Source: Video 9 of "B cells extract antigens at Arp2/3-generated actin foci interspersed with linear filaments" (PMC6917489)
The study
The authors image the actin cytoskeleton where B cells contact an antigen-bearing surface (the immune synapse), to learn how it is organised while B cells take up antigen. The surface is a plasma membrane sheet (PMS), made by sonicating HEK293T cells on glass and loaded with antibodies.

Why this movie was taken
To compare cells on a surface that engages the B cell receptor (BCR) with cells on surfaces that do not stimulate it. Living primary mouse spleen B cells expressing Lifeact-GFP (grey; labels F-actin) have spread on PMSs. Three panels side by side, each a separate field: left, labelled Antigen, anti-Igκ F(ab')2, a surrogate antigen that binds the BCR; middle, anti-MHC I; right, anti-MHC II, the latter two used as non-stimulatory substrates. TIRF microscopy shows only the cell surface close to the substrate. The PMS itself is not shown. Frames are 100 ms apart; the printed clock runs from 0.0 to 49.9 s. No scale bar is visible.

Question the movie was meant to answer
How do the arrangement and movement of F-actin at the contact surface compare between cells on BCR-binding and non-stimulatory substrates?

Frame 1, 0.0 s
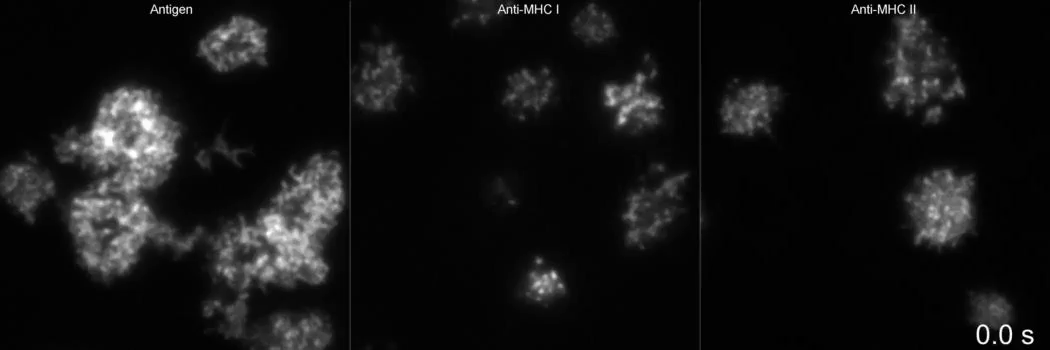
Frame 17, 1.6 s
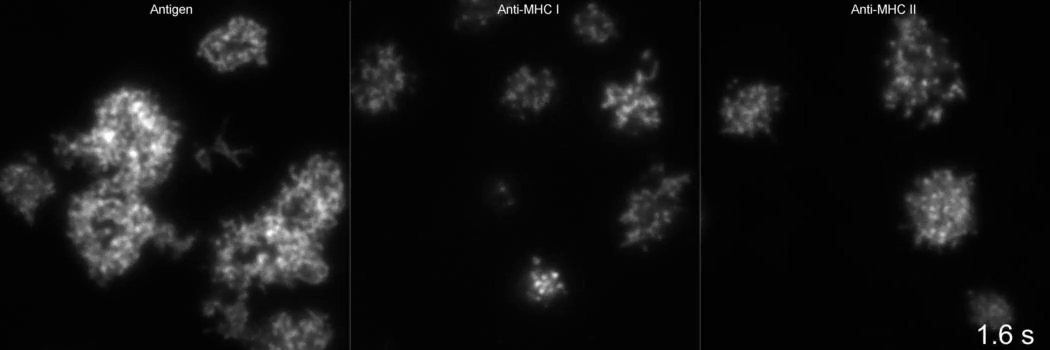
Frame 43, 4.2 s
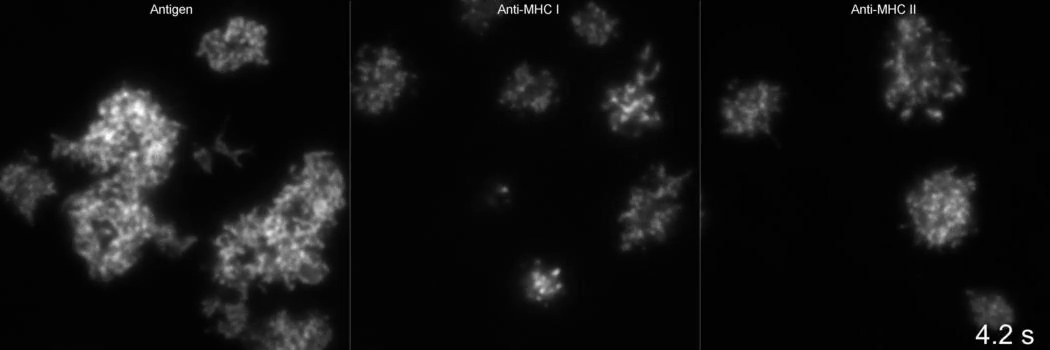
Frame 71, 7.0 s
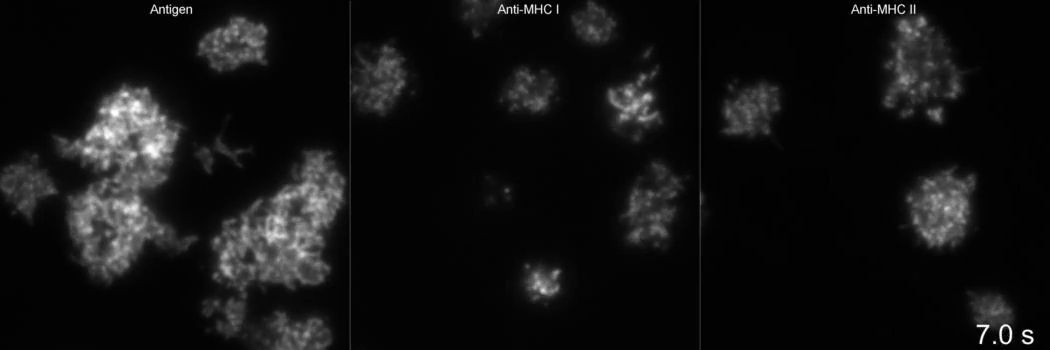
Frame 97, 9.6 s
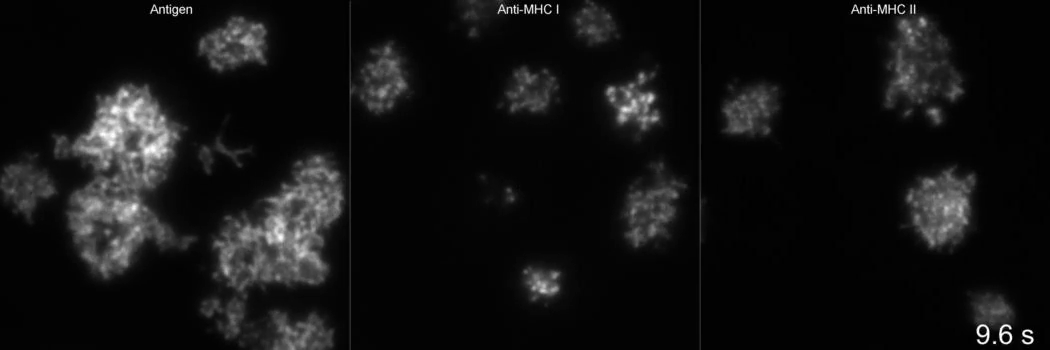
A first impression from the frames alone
An isolated forked structure keeps its branch tips fixed while its actin redistributes and its satellite patch thins. Seen: a faint structure with a long upper branch and a forked right branch stays in place for 50 s with no visible cell body. Actin concentrates near its branch point at about 16-22 s and in several foci at about 37-43 s, then smooths into plain strands by 49 s. The neighbouring satellite starts as a broad, roughly triangular patch and ends as a narrow strand with a small focus. Inert debris should not redistribute F-actin. Inference: it could be the anchored foot of a cell above the TIRF zone, a membrane fragment torn from a B cell and still turning over actin, or retraction fibres left by a departed cell. B cells pull on strongly bound antigen, so a shed, antigen-anchored fragment is plausible but not shown.

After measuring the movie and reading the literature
Forked actin patch follows a scrap of antigen
A small forked patch of moving actin that seems to lie alone on the glass matches, in this one field, isolated scraps of antigen-coated membrane shown in the paper's own figure, so its fixed tips probably mark where antigen is available; whether a whole cell, a neighbour's arm or a torn-off fragment is touching the scraps cannot be told from the movie.

Two tests that would settle this cannot be run: a numerical alignment of the movie with the stained membrane sheet, and any view above the contact plane. What follows rests on one structure in one field.

Seen. In an open gap beside two large cells lies a thin forked actin structure with a small satellite. Its ends stay in place to within a few pixels for 50 s while actin moves inside: bright at the root of the upper branch at 15-19 s, then fainter along the strand, then bright at the right-hand branch point at 37-41 s. Its total rises by 36% and returns near its start; the satellite loses more than half; cells lose 17%. Slow changes are over four times pixel noise. This is not focus drift, fading light or inert debris.

The movie leaves out the substrate, but the paper's Figure 4 - figure supplement 1A shows it for this field. In the dark gap are isolated membrane scraps, and 7 of 7 that I could place by eye lie within about five pixels of a landmark of the fork or satellite. It is not colour bleedthrough, because the scraps are clear at two tips where green is not visible in the figure. Antigen was laid down and bare glass blocked before cells were added. So the outline probably follows antigen. Against this, the scraps look like separate blobs while the actin is continuous, some faint specks carry no actin, and the match was made after seeing both images.

Untested: cause, and whose actin it is. A lack of haze first suggested a fragment without a cell. But in Video 2 one landing cell appears as four separate patches with almost no signal between them and becomes one contact within 36 s. A living cell can thus look like this, although for a shorter time and in a movie with clipped background. A model-based test for a hidden cell failed its control. No bridge to the neighbour was seen, and no tearing. I put a cell or arm at 75%, a fragment at 20%.

No other long-lasting fork was found in five other movies, most of which do not show the sheet.

The first reader's description holds with small corrections; anchoring on antigen is supported, shedding is not. Lymphocyte actin following patchy ligand is known for T cells (PMC6154019). What is left is one more instance, pictured but not described in the paper passages I read. A z-stack with a membrane dye would decide.

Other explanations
1. Foot of a cell whose body is above the TIRF zone (about 45%).
For: fork plus satellite spans about 60 px, within one B-cell footprint (top cell about 80 x 60 px). Positive control, 1 of 1: the landing cell in Video 2 first shows 4 separate patches (689, 402, 154, 31 px) with 0.4 grey levels between them, and a single contact of 13,393 px by frame 25, 36 s later. So absence of haze does not exclude a cell. Caveat: that movie's background is clipped at 0, which may hide haze.
Against: the Video 2 pattern lasts under 36 s, the fork at least 50 s; haze at 10-12 px is 3.2-3.6, against 6.2 at the faint MHC I cell and 4.2 at the top cell.

2. Arm of the large neighbour crossing bare glass (about 30%).
For: the dot lies in between; the same cell extends a filopodium at about (100,190) after 20 s.
Against: the gap stays at 9-12 grey levels with no travelling signal.

3. Torn or shed fragment with active actin (about 20%).
For: no body, little haze, satellite fades.
Against: 0 tearing or departure events seen in 500 frames; scraps account for shape and anchoring.

4. Retraction fibres of a departed cell (about 3%): broad actin that rises by 36% speaks against.

5. Debris, focus or lamp (under 2%): fork rises while satellite and cells fall.

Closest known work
Nearest opened: PMC6154019 (T cells on sub-micrometre anti-CD3 dots; opened at passages): actin, TCR and ZAP-70 form patches that co-localise with ligand dots. Same: lymphocyte actin follows discontinuous ligand. Left as new: only the instance, a B cell contact on a natural branched scrap with moving actin over 50 s.
- PMC6917489 (source; opened): same field and PMS; fork not discussed.
- PMC13723395 (B cells on dynamic micropatterns; opened at passages): cells take up printed adhesive shapes, then spread on antigen with actin protrusions. Differs: intact cells, large patterns.
- PMC4552846 (abstract only, not opened): anucleate Dictyostelium and leukocyte fragments bleb. Lead for the fragment rival.
- PMC11473597 (abstract only, not opened): migrasome review. Lead for the retraction-fibre rival.
My searches returned no paper on antigen-anchored B-cell fragments with moving actin.

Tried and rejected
- Focus, lamp, bleaching: rejected. Repeated frames: none.
- Lack of haze as proof of no cell: first leaned to a fragment, then rejected, since the Video 2 landing cell shows none between its patches (clipped background is a caveat).
- Blur model for a hidden cell: +1.0 to +1.3 inside the hull, +0.5 outside, fit rms 0.7; its control (faint MHC I cell) gave -1.8, so it decides nothing. The plain hull test gave 5.8 inside and 4.3 outside at 5-7 px, but concave shapes give this anyway.
- Bridge to the neighbour: none seen.
- Left arm as proof that isolated patches rejoin a cell: its sampled minimum never fell below 20 grey levels, so it never separated.
- Fork-satellite link: valley 26-30 at 10-19 s, 11 at 40 s; shared contact or blur.
- Figure-to-movie registration: not possible.

